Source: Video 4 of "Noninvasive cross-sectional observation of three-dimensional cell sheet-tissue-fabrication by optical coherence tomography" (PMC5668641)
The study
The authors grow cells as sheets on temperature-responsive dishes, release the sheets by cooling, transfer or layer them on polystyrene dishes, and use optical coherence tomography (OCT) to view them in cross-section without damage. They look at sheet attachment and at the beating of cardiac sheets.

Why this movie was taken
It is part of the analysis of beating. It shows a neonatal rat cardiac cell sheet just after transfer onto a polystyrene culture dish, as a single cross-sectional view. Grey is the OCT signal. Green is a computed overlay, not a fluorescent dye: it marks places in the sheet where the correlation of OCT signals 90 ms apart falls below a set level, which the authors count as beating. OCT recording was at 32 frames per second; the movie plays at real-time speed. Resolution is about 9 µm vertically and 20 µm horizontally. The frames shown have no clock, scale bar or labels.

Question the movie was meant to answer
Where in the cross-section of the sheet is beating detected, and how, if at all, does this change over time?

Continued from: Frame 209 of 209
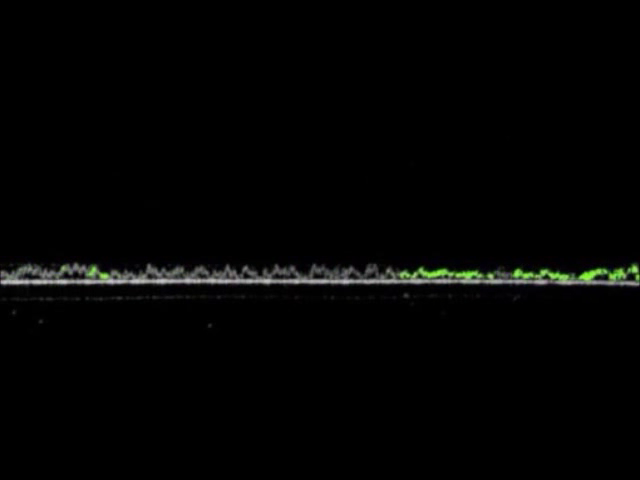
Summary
The sheet behaves as an excitable, mechanically linked tissue soon after transfer. The likely sequence is that a regular pacemaking source at or beyond the thin, raised end fires, gap junctions pass excitation from cell to cell, and each region shortens and then relaxes. The first beat was under way at frame 1. Later beats began near frames 33, 74, 115, 154 and 194, about 40 frames apart (roughly 1.3 s if movie frames match OCT frames). Each front starts fast, and where the movie shows it, repeatedly hesitates partway along the flat thin stretch (frames 38–42, 79–82, 120–124, 158–162, 198–202), slows again at the ridged border, crosses the deeper ridges quickly and slows before the thick opposite end. It needed nearly a cycle to get there, so one beat started before the last had cleared. That is slow: even if the section spans the 14 mm an instrument of this stated resolution can scan [PMC5343287], the average is only about 1 cm/s, against about 13 cm/s in healthy neonatal rat monolayers [PMC5644204]. The thick end moved strongly on beats one, three and five (frames 31, 112–117, 193–199) and weakly on two and four (76–89, 156–165). A still gap often trailed the front, probably separating shortening from relaxation.

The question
The movie answers this partly. It clearly shows where motion is detected: nearly the whole section at some time, but never all at once. Motion starts at the thin, raised end, crosses the ridged middle and reaches the thick end. Frames 1, 52, 103 and 166 show different stages across successive beats, and frame 209 closely resembles frames 5 and 166, showing that the pattern recurs. Over these 209 frames the pattern cycles without an evident lasting spread or loss of beating; the main beat-to-beat difference is at the thick end. The overlay cannot separate active contraction from passive pulling, nor small movement from none. One section and about six beats cannot show longer-term change.

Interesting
1. The thick end responds strongly, weakly, strongly, weakly, strongly, and the manner differs too. On strong beats it moves almost at once out to the edge; on weak beats a shrinking band passes outward in order. This could be mechanical alternans from incomplete calcium or electrical recovery, or a second path outside the section, or pulling, that acts only on alternate beats. Simple conduction block fits less well, since weak beats still travel outward. Confidence is low to moderate: there are only five beats, and the opening tail of the beat before them fits neither class cleanly. Longer recordings with voltage and calcium dyes at several pacing rates would test it.

2. Fronts repeatedly slow at the same places, in flat tissue as well as at the ridged border. This suggests locally weak coupling or a sudden electrical load, and shows folding is not required. I am fairly confident of the delays in motion, less so of their cause, because the wave may curve outside the section. Volumetric OCT with optical mapping, pacing from the opposite end and connexin-43 staining of the same site would help.

3. Many ridges move, still and move again within one beat, the two onsets usually seven to ten frames apart. In the still gap they remain less like their resting shape than they are between beats, which favours a brief held contraction between shortening and relaxation over two separate twitches. Confidence is moderate, because relaxation is gradual and video compression may leave traces of earlier frames. Directional displacement tracking with simultaneous calcium imaging, repeated with a myosin inhibitor such as blebbistatin, would test it.

